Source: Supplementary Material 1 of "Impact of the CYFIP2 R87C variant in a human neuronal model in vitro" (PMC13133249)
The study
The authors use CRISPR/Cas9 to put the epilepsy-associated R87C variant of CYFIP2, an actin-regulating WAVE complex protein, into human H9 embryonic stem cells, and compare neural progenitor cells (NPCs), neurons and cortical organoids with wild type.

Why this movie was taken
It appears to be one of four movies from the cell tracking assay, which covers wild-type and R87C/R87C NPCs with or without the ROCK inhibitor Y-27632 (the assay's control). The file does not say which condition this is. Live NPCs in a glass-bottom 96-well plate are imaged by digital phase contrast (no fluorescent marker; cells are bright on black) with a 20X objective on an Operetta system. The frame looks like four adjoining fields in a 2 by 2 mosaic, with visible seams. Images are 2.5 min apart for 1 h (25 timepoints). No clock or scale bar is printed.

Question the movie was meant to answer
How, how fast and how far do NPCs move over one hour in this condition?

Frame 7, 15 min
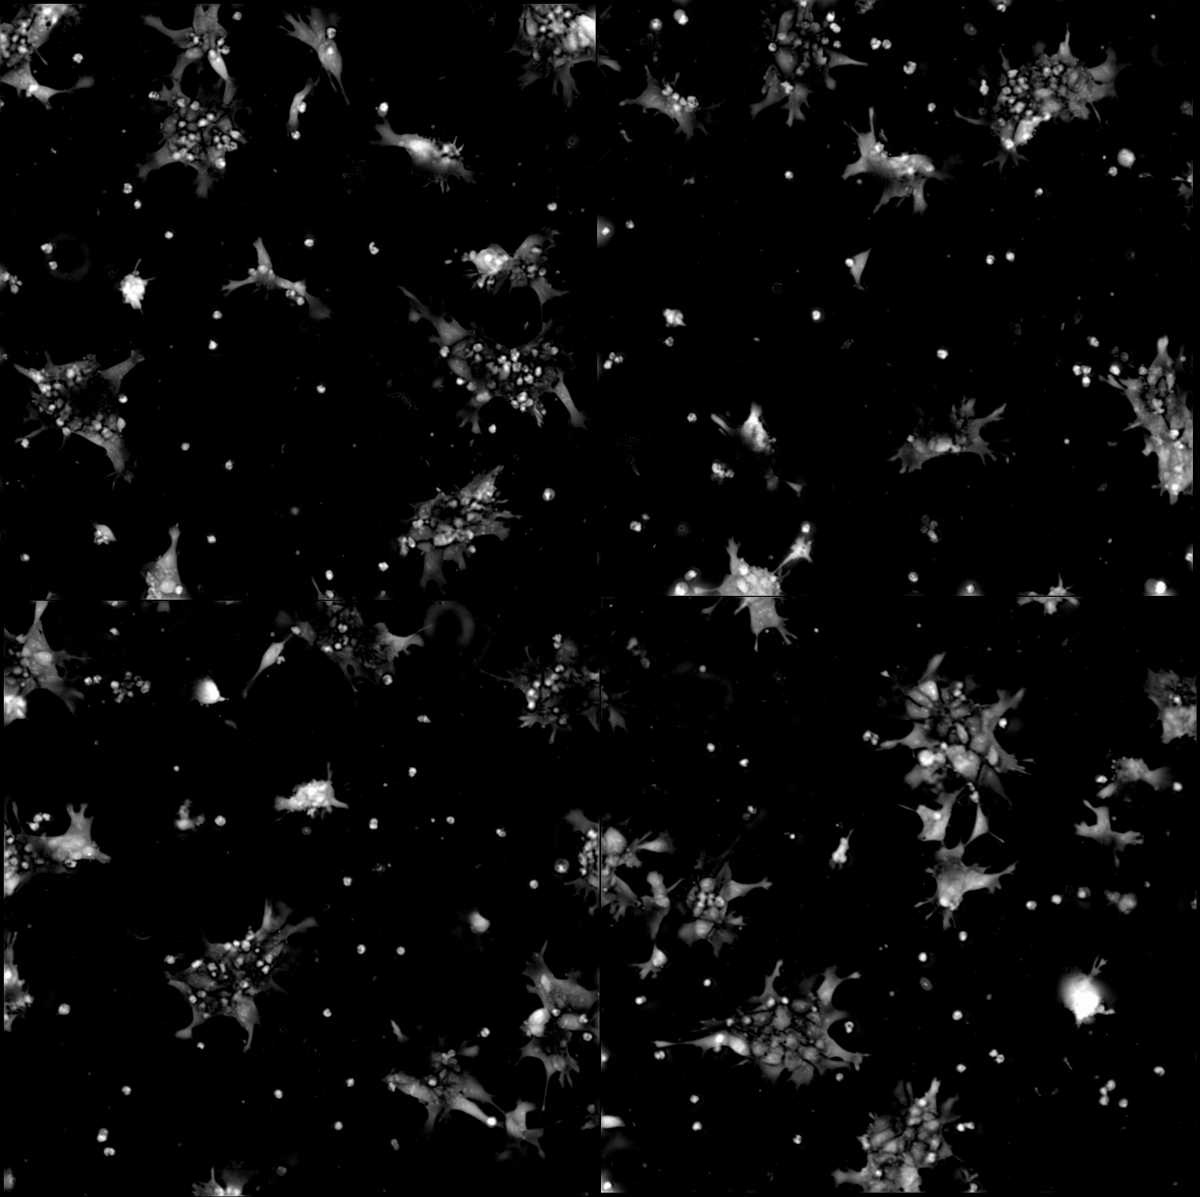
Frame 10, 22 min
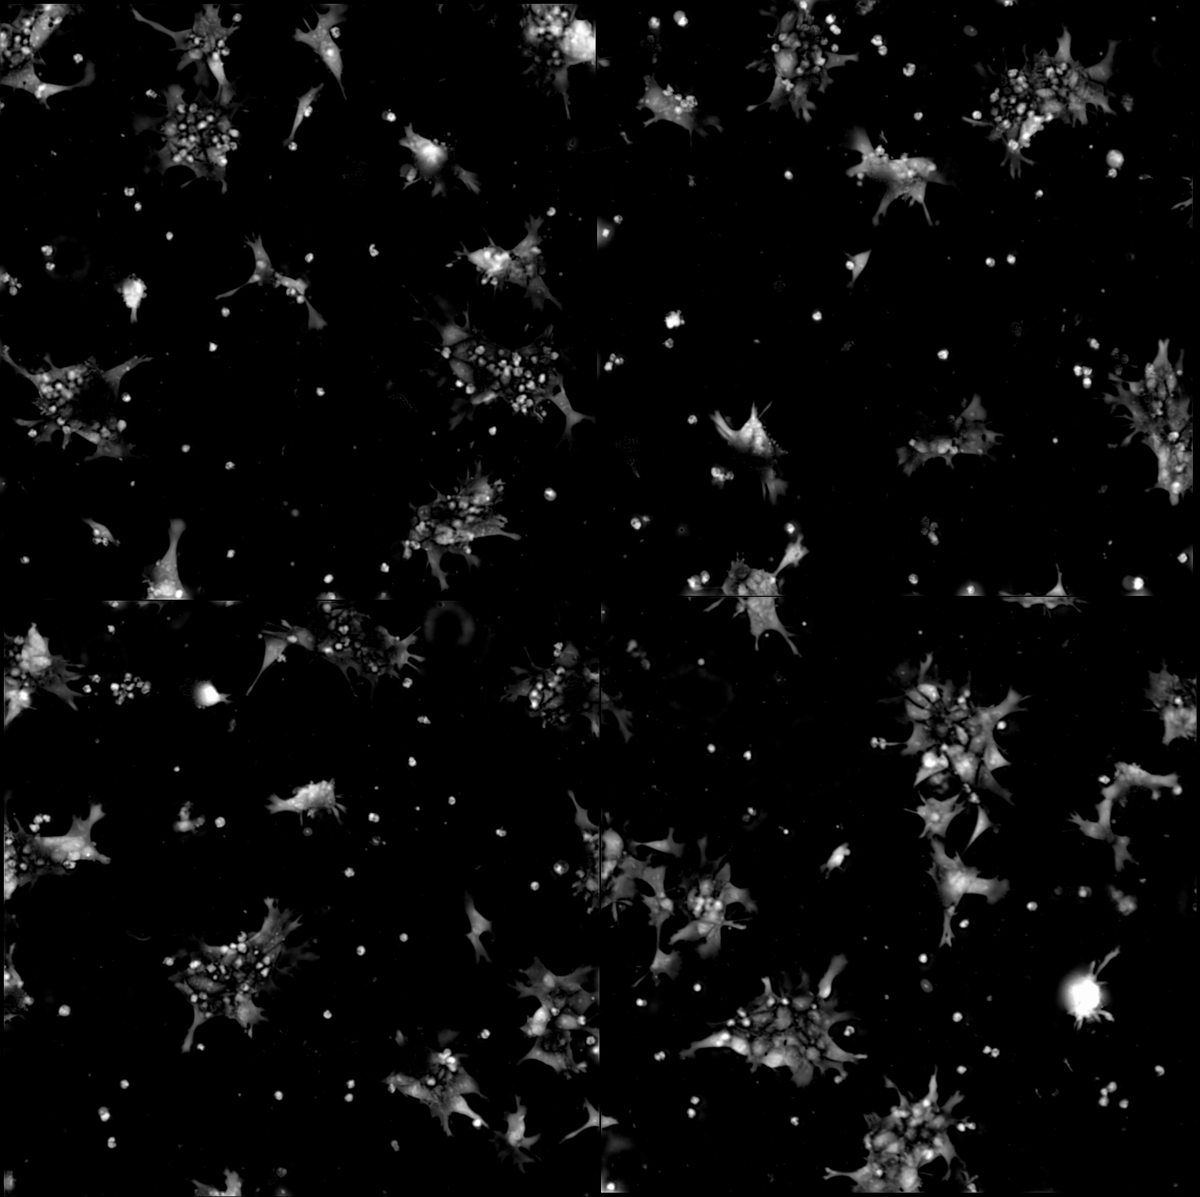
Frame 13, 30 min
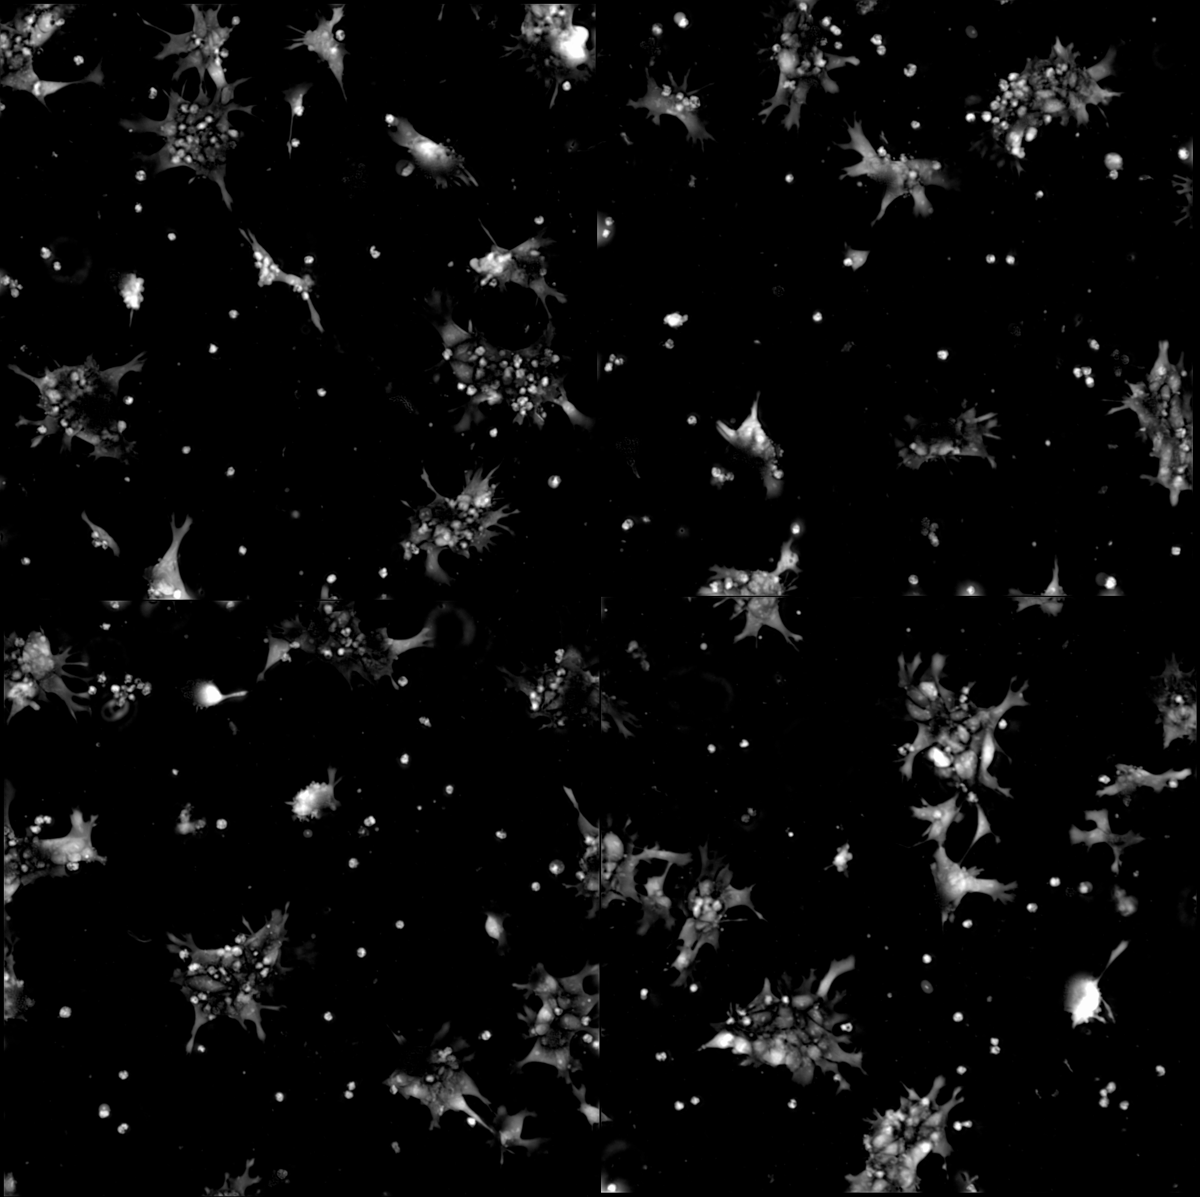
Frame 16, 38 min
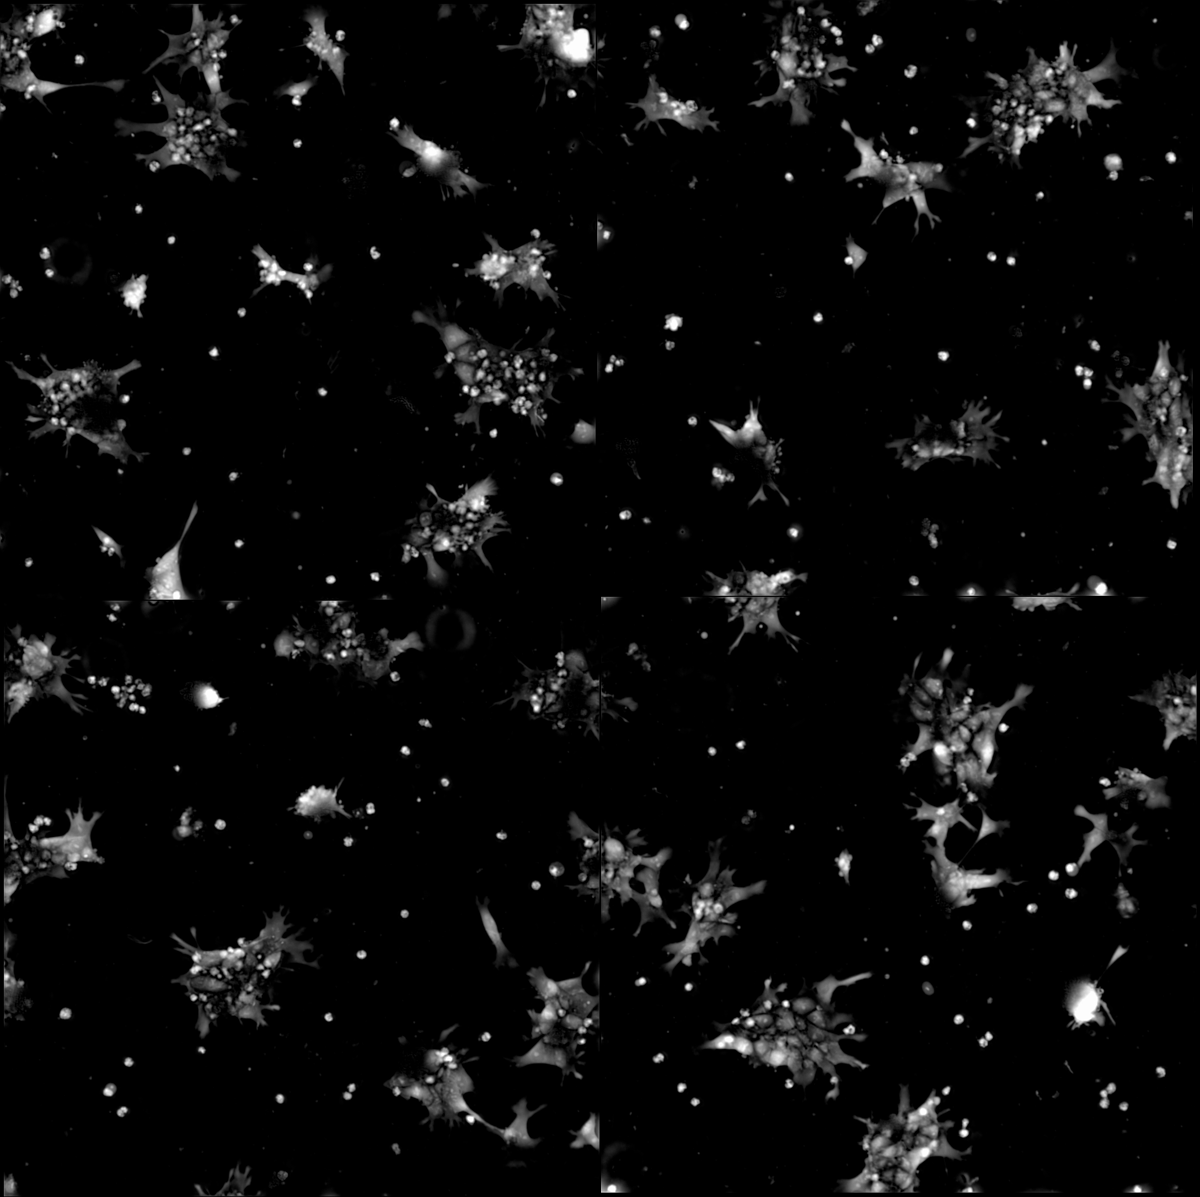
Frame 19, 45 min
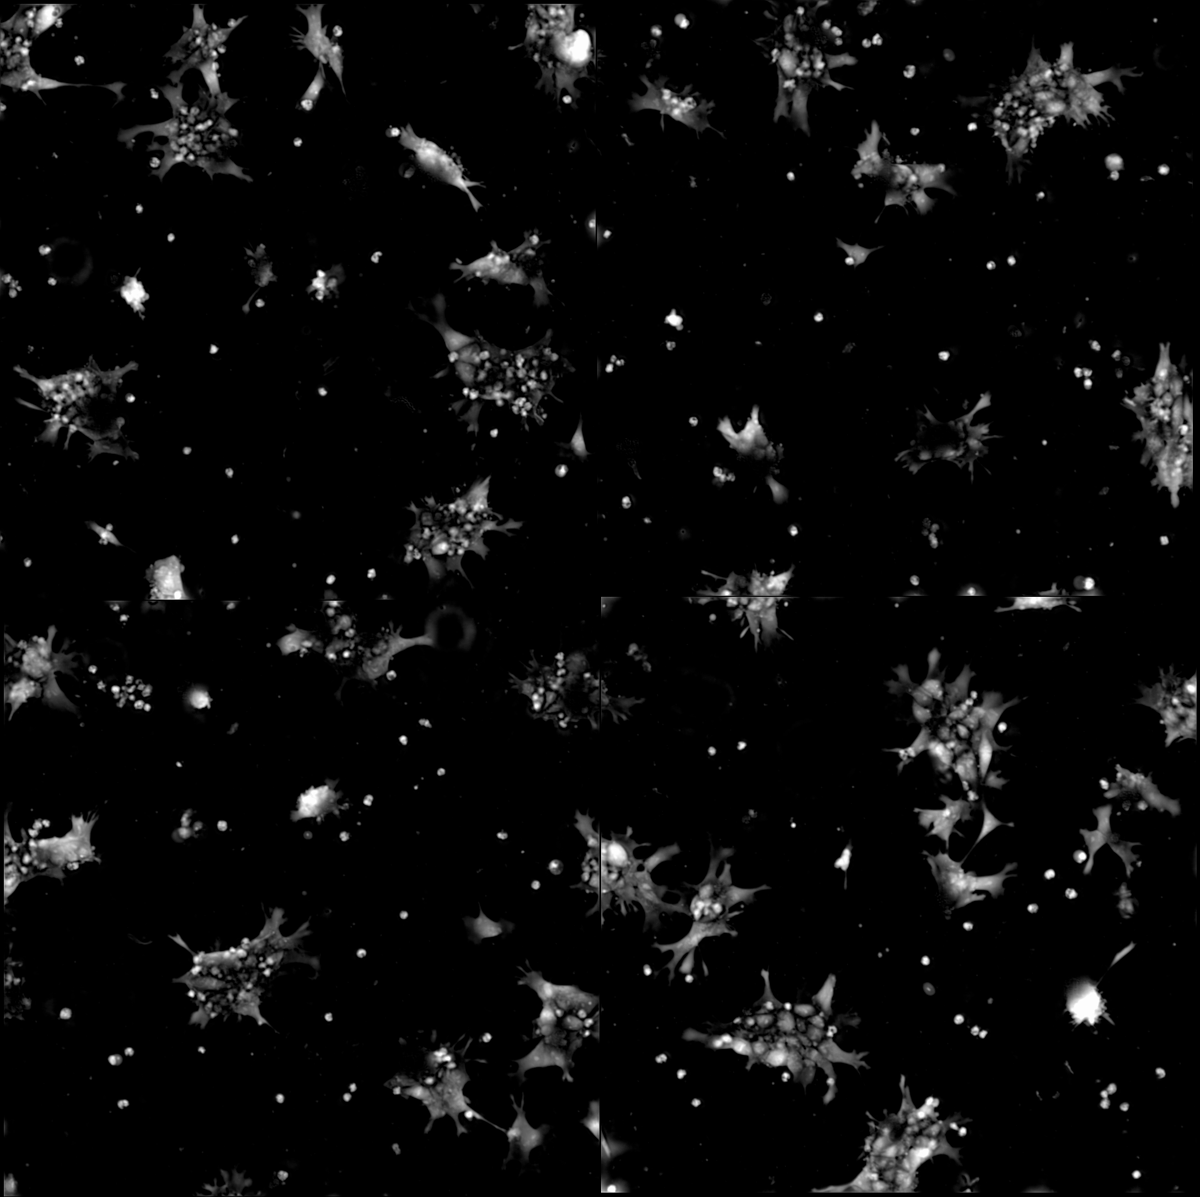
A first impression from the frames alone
A mound extrudes a club-ended process whose neck thins and breaks, leaving a spindle-shaped piece that neither recoils nor spreads. Seen: from about 12 min the mound pushes out a process. By about 30 min it is a club on a thread-like neck, the neck is lost from view by 50 min, and the distal piece stays where it was, still pointing along the old neck to 60 min. Established: a stretched arm whose adhesions fail normally snaps back, as other arms in this movie do. Inference: here the distal end held and the neck failed, which fits either a cell leaving a pile or pinching-off of a cytoplasmic fragment. The lack of spreading for at least 10 min after the break slightly favours a fragment or a poorly adherent cell. Neither the notes nor the background settles which.

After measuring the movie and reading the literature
Clubbed arm tears free from a cell pile
In one event, a pile of human neural progenitor cells pushes out a club-shaped arm whose thread-like neck thins and breaks about 45 minutes in, leaving a separate spindle that shortens slowly and has not spread again by 60 minutes; without a nuclear marker it cannot be told whether this is a small cell or a piece of one.

This report rests on one event, and the test that would identify the piece, a nuclear stain, cannot be run here.

Neural progenitors in this culture sit in piles that push out and pull back arms. One arm of the brightest pile is cut off instead. Nothing is present at that spot for five frames. From 15 to 27.5 min material flows into a growing arm, its signal rising from 2.6k to 18.5k, and then inflow stops. The arm is now a club on a thread. Over the next 17 min the tip is forked and advances while the facing edge of the pile draws back; the drift-corrected gap grows from 11 to 25 px. A faint thread survives at 45 min. At 47.5 min it is broken, with a bead in the gap, and the pile-side stub then shortens. The first reader's sequence is right, with two corrections: the break falls at 45-47.5 min, and the freed piece does contract, losing 27% of its length, mainly at its outer end. It does not snap back or spread again in the time left.

Cell or fragment? I first leaned on its signal, larger than 4 of 5 isolated spread cells and than the median of 46 round ones. A control weakened this: 7 of 119 attached arms in this movie, and 40 of 729 in all four, carry as much, and a neighbouring arm of the same pile, measured at up to 25k with some halo, was then withdrawn. I therefore put a small departing cell at about 50% and a fragment at about 42%. Lack of spreading does not separate them, because it was watched for under 15 min and the tip had been active before.

None of the 3 other movies showed the whole sequence, but the screens have unknown sensitivity. Relatives occur. Of three separations followed in movie 2, one recoiled at once, one parted without rounding and one stayed spindle-shaped for two frames before rounding. A second link in the main movie broke and recoiled. Slow release is thus neither the rule here nor unique to it.

The supplement lists this file as wild type with Y-27632, though no panel match confirmed it. ROCK inhibition is known to promote neural crest departure with long protrusions, the nearest result; fragmentation has instead been tied to excess ROCK activity. Cause is untested. The paper's tracking figures, Fig. 2F and Supplementary Fig. 5, show averages and stills only, and Fig. 4 adds SEM. This is a real, well-resolved single case of a familiar kind, of modest interest.

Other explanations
1) Pinched-off arm without a nucleus, about 42% (raised). For: grew like an arm, no nucleus, ordinary arms reach the same signal, stopped advancing when severed. Against: upper 6% of arm signals; active forked tip. The first reader's 'poorly adherent' is not favoured: the proximal end held its place, and lack of spreading was watched for only 12.5-15 min.
2) Still joined by a thread below display threshold, about 5%. For: clipped background. Against: bead, gap, shortening stub.
3) Pre-existing neighbour that only touched the mound, about 1%. Against: nothing there in frames 1-5.
4) Stitching, focus or repeated-frame artefact, under 1%. Against: away from seams, smooth over 18 frames.
5) Late cytokinesis, about 1%: no division seen, but the mound is saturated.
Internal control: the lower-right arm of the same mound lengthens, then is largely withdrawn by frames 20-22 (25k->4k), so arms of this pile can retract normally.

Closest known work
Nearest, PMC2577655 (opened, passages): Y-27632 or C3 speeds emigration of neural crest cells from explants and gives irregular shapes with long protrusions. Same: neural-lineage cells leaving a mass. Differs: no neck breakage in the passages read; neural tube explants. Left as new: only the frame-by-frame thinning, beading, break and slow shortening in one human NPC event.
PMC4848558 (opened): Y-27632 elongates monocyte trailing ends; Rho needed for tail retraction. Same: failed retraction. Differs: cell type; no severed piece in passages read.
PMC7842913 (opened): failed rear detachment leads to cell fragmentation. Same: an adhered part outlasts its neck. Differs: driven by excess RhoA/ROCK activity and blocked by Y-27632, which counts against a simple drug explanation here.
PMC2645504 (opened): model of cytofission by opposed leading edges. Same: two parts pull apart. Differs: a model, citing Dictyostelium.
PMC12341899, PMC7842960, PMC13419584: search results only, not opened.

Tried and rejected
Signal size as proof of a whole cell: weakened by the attached-arm control (7 of 119; 40 of 729) and by the sibling arm. ROCK inhibition as the reason for slow release: untestable with one event and one movie per condition; a second link in this movie recoils, one detachment in movie 2 is also delayed, and published fragmentation is of the opposite sign. My earlier statement that linked cells in movie 2 round up within one frame held for 1 of 3. Least-cost neck path stopped inside the club; replaced by a fixed-axis profile. First split screen missed the event; rebuilt. Candidate counts per condition not compared: most are threshold flicker, debris contacts or seam effects. Matching movie to Fig. 2F failed. Mound mass loss unmeasurable (saturated).

